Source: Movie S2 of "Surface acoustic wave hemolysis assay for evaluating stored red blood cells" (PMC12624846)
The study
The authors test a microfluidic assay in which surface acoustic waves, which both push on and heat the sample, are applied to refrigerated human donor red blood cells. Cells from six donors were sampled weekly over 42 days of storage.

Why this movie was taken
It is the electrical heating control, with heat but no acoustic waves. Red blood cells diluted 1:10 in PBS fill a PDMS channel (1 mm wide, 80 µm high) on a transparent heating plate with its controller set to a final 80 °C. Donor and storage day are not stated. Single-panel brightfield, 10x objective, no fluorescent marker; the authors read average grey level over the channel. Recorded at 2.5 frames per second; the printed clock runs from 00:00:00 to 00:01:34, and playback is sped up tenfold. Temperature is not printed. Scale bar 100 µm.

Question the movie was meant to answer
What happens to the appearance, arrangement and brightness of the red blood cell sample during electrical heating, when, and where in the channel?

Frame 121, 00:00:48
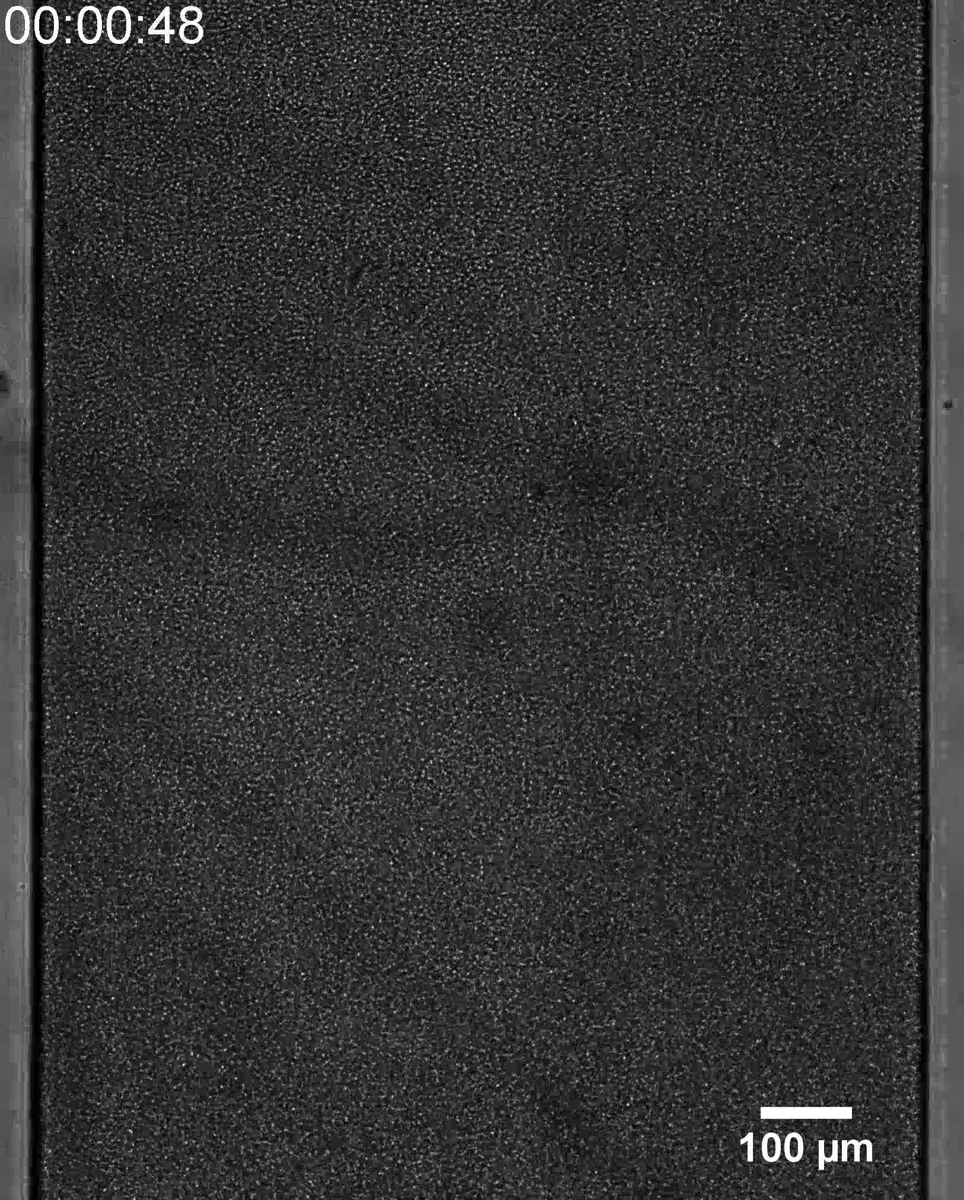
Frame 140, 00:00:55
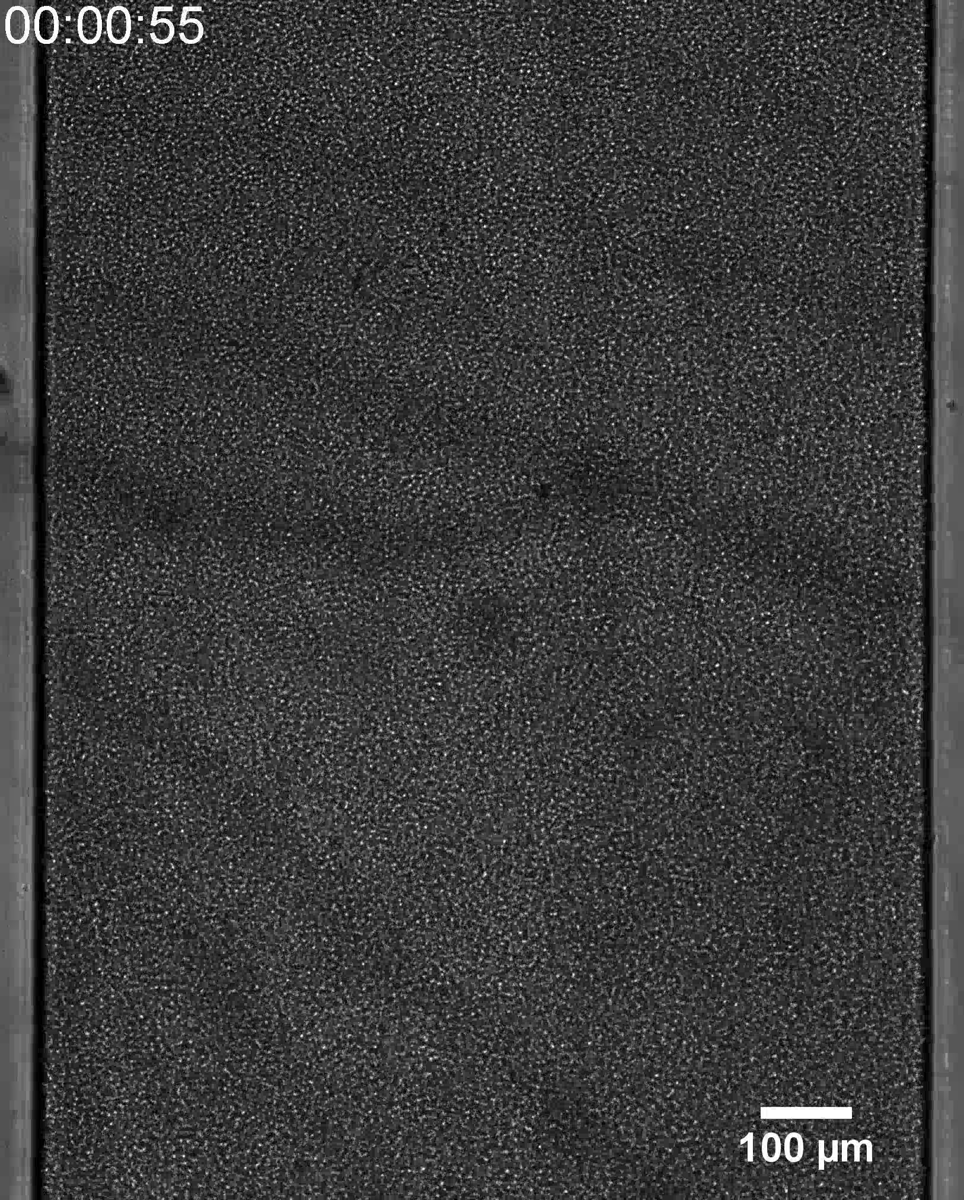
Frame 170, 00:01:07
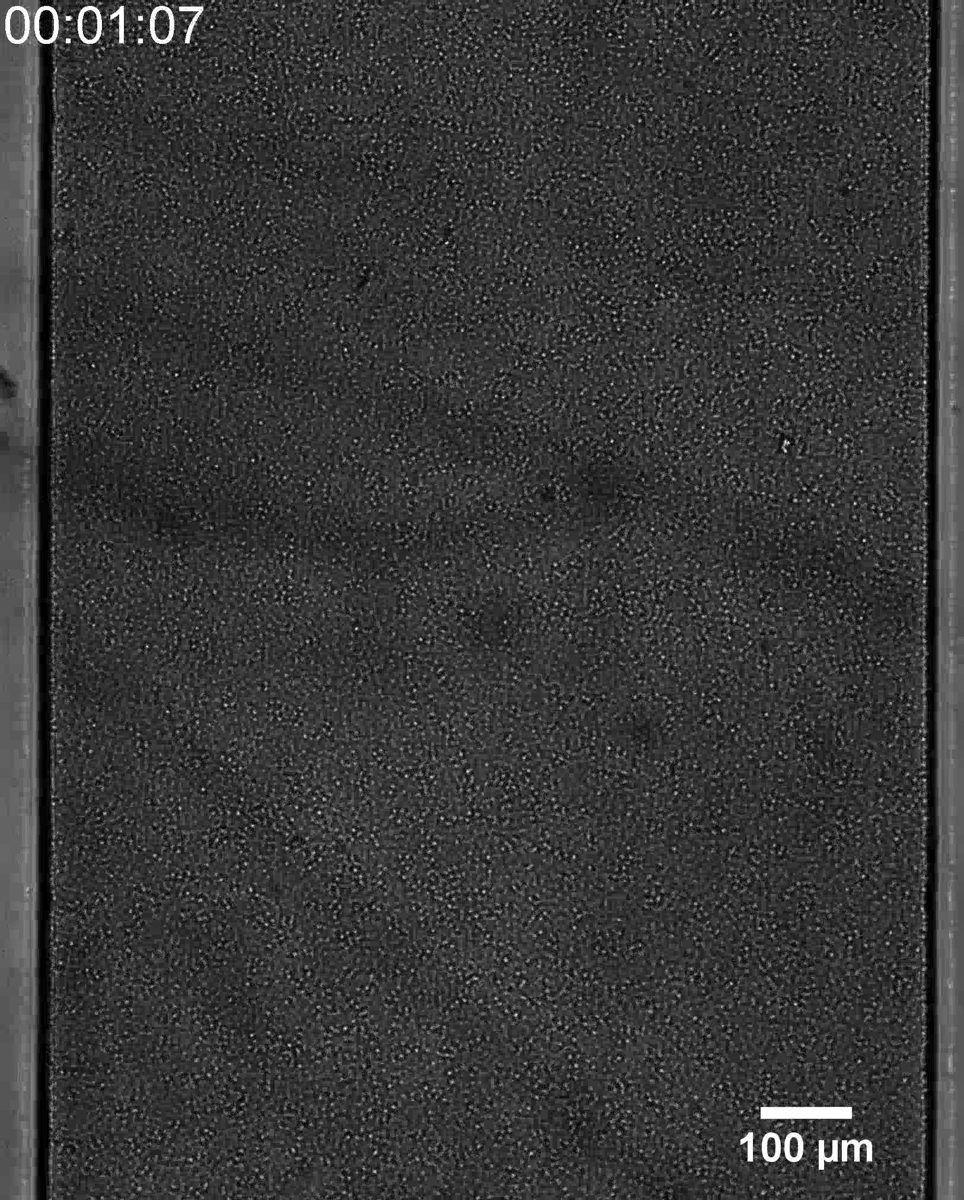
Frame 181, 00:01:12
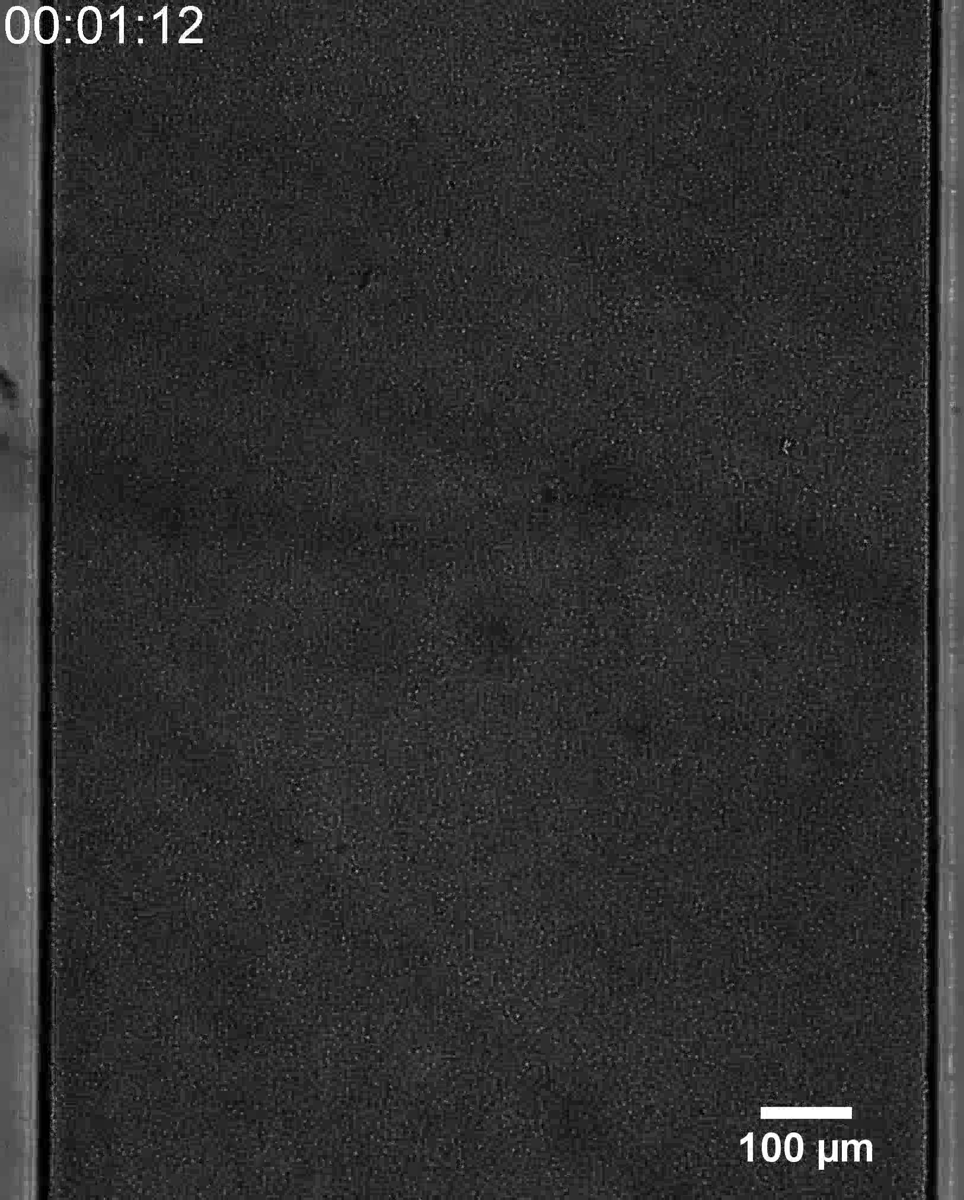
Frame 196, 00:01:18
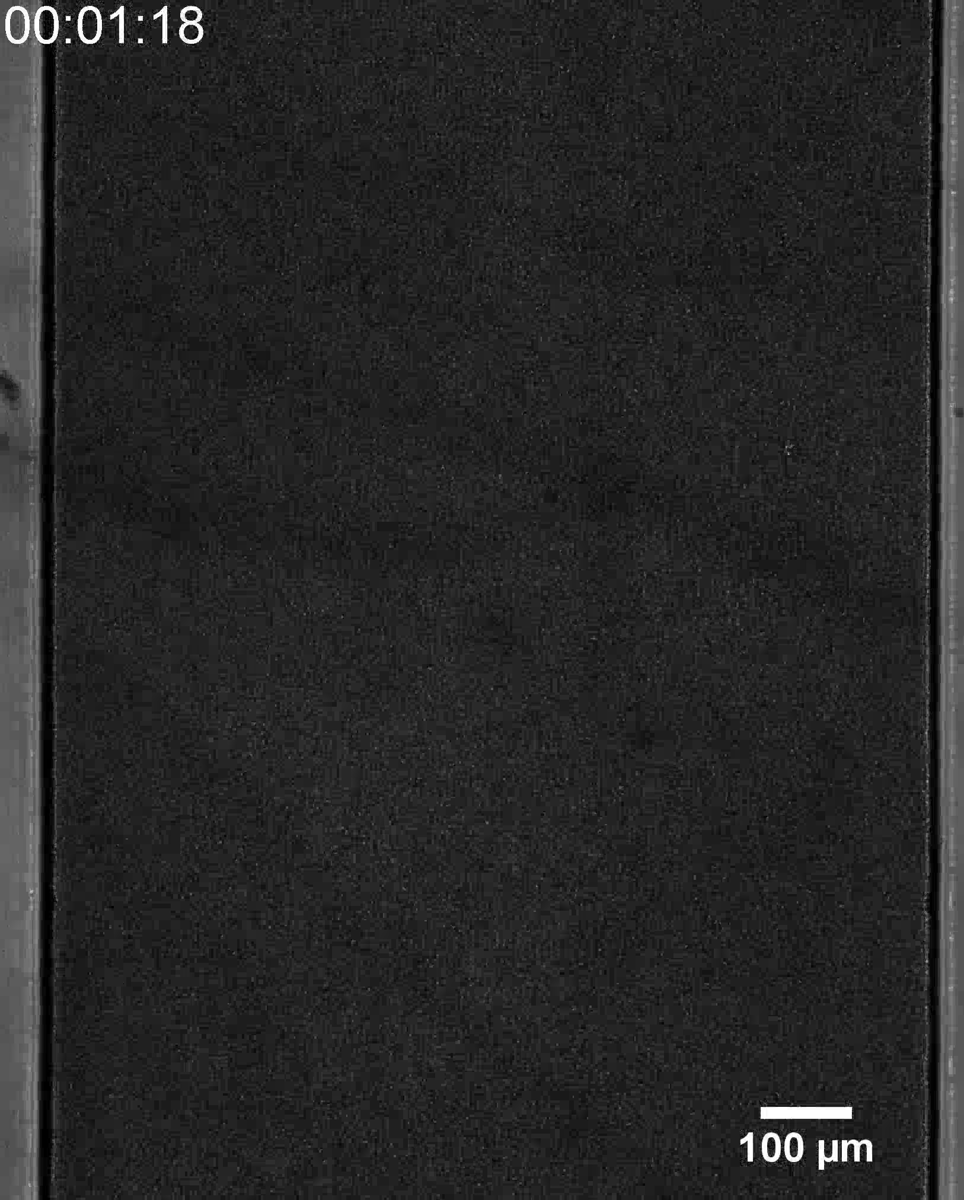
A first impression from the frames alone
Cells vanish as fixed specks come back into focus, so focus may contribute to apparent lysis. Small fixed specks and a curved dark particle are clear at about 24-35 s, softer at about 40-60 s, and crisp again at about 64-70 s. The first crisp period begins while the cells' bright points are nearly flat. The second coincides with cells disappearing. Nearly transparent cells lose contrast when focused exactly. If the focal plane returned to the earlier plane, part of the 64-72 s loss could be optical, and cells differing in height or size would cross that plane at different moments. Loss beside crisp neighbours, and no return of the cells, still favour lysis. The notes use the smooth early fade to dismiss focus but do not weigh the returning debris focus.

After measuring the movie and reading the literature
Focus drifts, but cells likely do disappear
In this one heated blood movie some fixed specks change sharpness, which fits a drifting focus, but the red cells then vanish in patches across the whole field, the field darkens and they do not come back, which fits bursting better than a focus illusion, although no focus-controlled run exists to prove it.

The tests that would settle this, a z-stack through heating and a haemoglobin or membrane marker, are not available. What follows rests on one movie.

The worry was that red cells seem to vanish at 62-76 s partly because the microscope returns to a plane where transparent cells lose contrast, with fixed specks as witnesses. The witnesses are weaker than described. Only 1 of 6 in-channel specks clearly goes sharp, soft and part-sharp (depth 0.74, 0.34, 0.53). The curved particle barely dips in depth; it mainly becomes easier to see. None of 3 specks tested regains its early image (match 0.45-0.61, as mid-movie), and a speck on cell-free PDMS loses its bright halo for good. Some focus drift is likely; a return to the early plane is not shown. Part of the late crispness is probably unmasking as cells go.

The movie holds its own comparison. At 18-36 s cell contrast dips and recovers fully (22.5, 15.4, 30.9) with channel brightness nearly unchanged. Whether that is focus or cell shape is not known, but it is a reversible fade. At the same relative contrast, the late loss is patchier in 20 of 20 field tiles and 4 of 4 frame pairs (median local-contrast CV 0.31 against 0.20-0.22). Intact cells stand beside blank ground. A synthetic, compressed uniform fade stays even (CV 0.16-0.19 over frames 168-176). Bright points above 0.8 of channel mean fall from 8,261 to 276 between frames 156 and 188 and do not return; after the early fade they did (773 to 8,131). Meanwhile the channel darkens from 61.7 to 36.5 beside steady PDMS, which a focus change would not be expected to do.

Evidence against: the brightest remaining points dim as well, from 2.13 to 1.41 times the mean, much as in the early fade. Remaining cells keep their profile, but a control shows that this measure hardly moved during the early fade either, so it says little. Absence of contrast reversal is weak for the same reason. Single-cell tracking failed its controls. Cells at different heights could cross focus at different times. A shared optical contribution is therefore possible, and I put a sizeable one at about 0.14.

The source paper plots the same last peak and fall, reads them as hemolysis then precipitation, and gives no focus check that I found. That transparent cells change with focus is known. The acoustic movie also loses cell contrast irreversibly but cannot test the specks.

Verdict: a recording nuisance worth a control; the evidence favours genuine cell loss, with lysis itself inferred.

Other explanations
(a) Focus returns to the f62-90 plane and hides intact cells, about 0.04. For: 1 of 6 specks part-sharpens. Against: 0 of 3 templates and not the PDMS speck return; patchy loss in 20 of 20 tiles; darkening; no recovery.
(b) Lysis plus a sizeable focus component, about 0.14. For: some drift; shared dimming of the remaining bright points, as in the early fade. Against: patchiness, unless cells lie at different heights, which only a z-stack excludes. Dimming could also come from a darkening medium or partial haemoglobin loss.
(c) On the specks: late crispness is mostly unmasking as covering cells go, about 0.6 as main cause. For: curved particle depth barely dips (0.45-0.48); early template not regained. Against: s6 weakens and deepens again (0.34 at f151, 0.53 at f163) before most cells have gone.
(d) Compression makes the blanks, below 0.05: synthetic compressed fade does not reproduce them, though its codec only approximates the journal file.

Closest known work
Nearest: PMC12624846 (opened, source): same movie, same peak and fall, read as lysis then precipitation. Left as new: only a focus check, which the text does not report.
PMC2760782 (opened): brightfield cells are nearly transparent, and intensity inside them varies with focus while background stays more constant. Same optical principle; macrophages, no heating or lysis.
PMC13702354 (opened): heating red cells at 45-47 °C for 30 min changes image intensity in a microchannel; no focus or single-cell test, below rapid lysis.
PMC3212570 (opened): nothing on focus. PMC5943362 (not opened, abstract): focus control for brightfield time-lapse of yeast.
Searches found no paper on focus drift as a confound of heat hemolysis brightness.

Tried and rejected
Tracking 6,666 bright points seemed to show abrupt asynchronous loss (median largest one-frame drop 0.39), but the same tracker gave 0.36 in the early reversible fade and 0.31 in two time-reversed windows, with similar spread; dropped, with its loss-time map. The constant-profile and no-reversal arguments were demoted after the early-fade control showed little sensitivity. A loose peak count (above 0.1 x mean) barely falls, 9,734 to 7,982 by f180, because it counts residual and codec noise; stricter thresholds fall strongly, so no exact number of lost cells is claimed. Speck gradient and ring measures were swamped by cells. Wall-edge profiles changed but gave no clean focus measure. One run returned nothing and was repeated. Repeated frames are limited to the first pair. Mapping clock to temperature from drift onset is inference and not relied on.

